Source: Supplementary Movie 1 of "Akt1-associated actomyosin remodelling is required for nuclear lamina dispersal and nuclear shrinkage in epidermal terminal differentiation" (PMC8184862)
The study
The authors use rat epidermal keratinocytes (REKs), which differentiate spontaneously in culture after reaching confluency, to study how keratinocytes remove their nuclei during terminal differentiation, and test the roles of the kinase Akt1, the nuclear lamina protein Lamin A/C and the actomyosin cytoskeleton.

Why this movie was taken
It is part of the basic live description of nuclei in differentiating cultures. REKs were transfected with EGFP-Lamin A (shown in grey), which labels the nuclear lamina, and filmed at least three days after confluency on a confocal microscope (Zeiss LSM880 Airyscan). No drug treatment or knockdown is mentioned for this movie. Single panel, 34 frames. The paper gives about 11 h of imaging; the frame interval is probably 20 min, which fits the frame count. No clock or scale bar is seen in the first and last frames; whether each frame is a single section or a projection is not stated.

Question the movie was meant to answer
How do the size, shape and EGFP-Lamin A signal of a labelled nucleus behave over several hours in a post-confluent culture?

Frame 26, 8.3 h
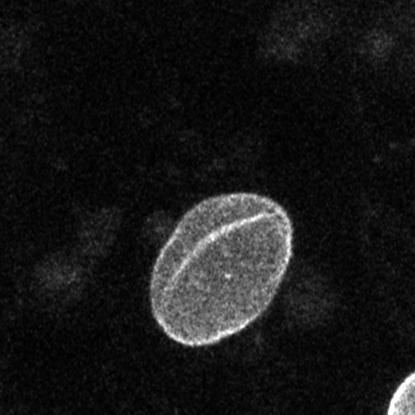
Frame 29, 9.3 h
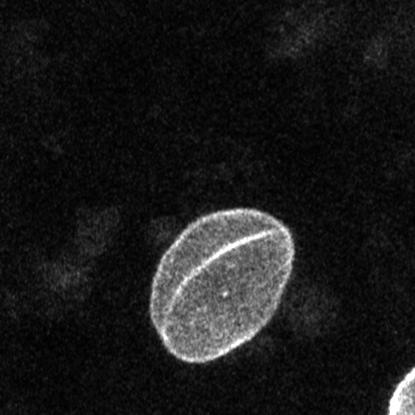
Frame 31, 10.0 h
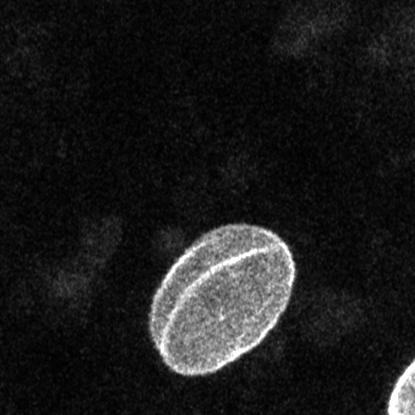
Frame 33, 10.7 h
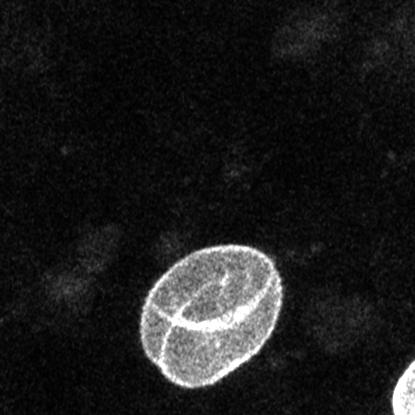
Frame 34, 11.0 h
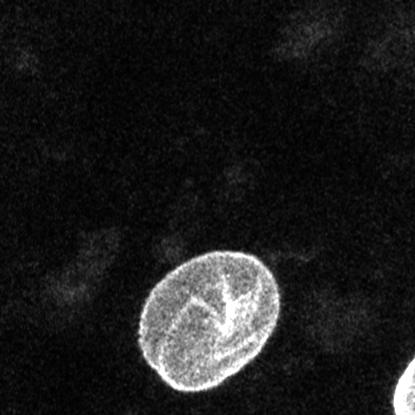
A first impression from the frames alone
The long lamina fold opens at a fork, and the fork becomes the junction of a new crossing fold. Seen: one smooth arc at 10.0 h. At 10.3 h it splits part-way along into two lines enclosing a lens-shaped area. At 10.7 h a broad band runs flank to flank and crosses the old crease at roughly the place, relative to the outline, where the fork was. At 11.0 h there is a branched cluster and a sharply bent remnant of the old crease. Inference: this resembles a crumpling sheet in which a single ridge becomes unstable and its stress gathers at a vertex that seeds the next ridge, rather than random new wrinkles. The first fold took hours to build and the pattern was replaced within an hour, so a mechanical threshold may have been crossed. The notes describe the switch but not the fork seeding the crossing fold. With 20 min sampling and perhaps a single section, continuity of the vertex is not proven.

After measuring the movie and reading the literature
One skin-cell nucleus refolded within about an hour
In 1 of 1 fully visible nucleus in this movie, a crease that had been stable for over an hour forked, was crossed by a broad new fold and became a tangle over part of the nucleus within about an hour, but it is not shown that the fork started the new fold.

What cannot be tested comes first. To show that a fork in a lamina crease seeded the next fold, one would need to follow the vertex at short intervals, know that both folds lie on the same face, and see it again. Frames are 20 minutes apart, there is no depth, and the only other movie shows the sequence in 0 of 1. The claim rests on one nucleus.

In that nucleus the pictures do show the described order: a smooth crease, a fork, a broad band crossing the crease, then a branched cluster. After alignment to the outline, pattern correlation drops from about 0.75 to 0.20-0.29, near the mismatch floor. But the left third of the pattern keeps its correlation, so the refolding is regional and the old crease is not wholly replaced.

The measurements lean against a seed. Fork and crossing are 12-15 px apart on a 169 px crease, which chance gives 14-19% of the time. The lower fork branch and later band do not coincide, the band's far arm has no visible precursor, and the bend in the final frame is 36 px from the crossing. The old crease runs unmarked through the former crossing. Two folds overlaid in depth would look alike. Fig. S4I shows nuclei from this imaging as sums of z-sections, and one looks like the central nucleus of Movie 2, so the movies may be sums too; Movie 1's display is unstated.

The outline loses about 12% of its area in the last 80 minutes, most in the step before the fork, with two contour measures agreeing. Against a simple area account, the first crease grew with only about 2% loss. Contraction is therefore associated with the refolding here and not shown to cause it. Signal rises about sixfold, which may reflect lamin load and certainly improves visibility.

In Movie 2, one edge-cut, saturating nucleus also shows lines that change between frames; the central nucleus shows only a short line before collapse. The paper uses Movie 1 as a nucleus of unchanged size, and no passage found discusses folds. Its Fig. 7A and 1 of 12 nuclei in S4I show unremarked lines.

The nearest opened work reports dynamic wrinkles in living epithelial nuclei, tied to rounding and longer-lived at high density. What remains is a detailed sequence in one post-confluent keratinocyte nucleus: a new case of a known kind. Seeding is kept at 10%. Z-stacks every one or two minutes would settle it.

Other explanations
1. Fork seeds the crossing fold (mechanical cascade). For: order, 12-15 px closeness. Against: 14-19% chance closeness, displaced band, no lasting vertex, 0 of 1 repeat, no depth. About 0.10.
2. Focus, tilt or rolling exposes other folds. For: dot moves relative to the outline; rim/interior contrast falls 2.3 to 1.5. Against: outline stays sharp and the left third of the pattern persists at 0.57-0.72, which argues against a wholesale plane change; a z-sum would make this rival weaker still. About 0.13.
3. Rising EGFP-Lamin A load drives folding. For: signal rises about 6-fold here and steeply in the folding nucleus of Movie 2. Against: brightening begins around frame 14, hours before the switch; it also makes folds easier to see; only 2 folding nuclei; no expression assay. About 0.08 as sole cause.
4. Early differentiation shrinkage. For: area falls at the end. Against: the published collapse is far larger and within 40 min; in Movie 2 the collapsing nucleus shows no comparable folds beforehand. About 0.04; the movie ends too soon to test it.

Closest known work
NEAREST, PMC13650492 (opened, passages): live lamin B1 imaging of epithelial (MCF10A) nuclei; wrinkles arise with rounding and falling cross-section, are reversible at low density and persist longer at high density; passive surplus-area model. Same: epithelial lamina folds and outline loss. LEFT AS NEW: only the detailed sequence crease, fork, crossing band, cluster in 1 rat keratinocyte nucleus of a post-confluent culture; its cause is untested.
PMC10308086 (opened, passages): surplus lamina area stored in folds, many shapes possible when slack; no junction sequence in the passages read.
PMC12376529 (opened, passages): rise of tagged progerin followed by wrinkling, time-lapse; mutant lamin, HeLa.
PMC7935925 (title and abstract only, not opened): ridge networks in crumpled sheets, an analogy.
No paper on a fold junction seeding a new nuclear fold appeared in ten title-and-abstract searches; these cannot exclude one.

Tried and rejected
First segmentation included dim neighbours; the second is loose before frame 16, so area was rechecked with two contours less dependent on threshold (still started from those masks). Column-wise ridge detection lost folds in frames 33-34 and was not used as evidence of absence. Junction-intensity test abandoned (near 255). The spot in frame 34 was not accepted as the same dot. 'The whole pattern was replaced' was rejected: the left third persists. 'Brightening nuclei fold' was dropped as a general claim (2 nuclei). All ten searches used.

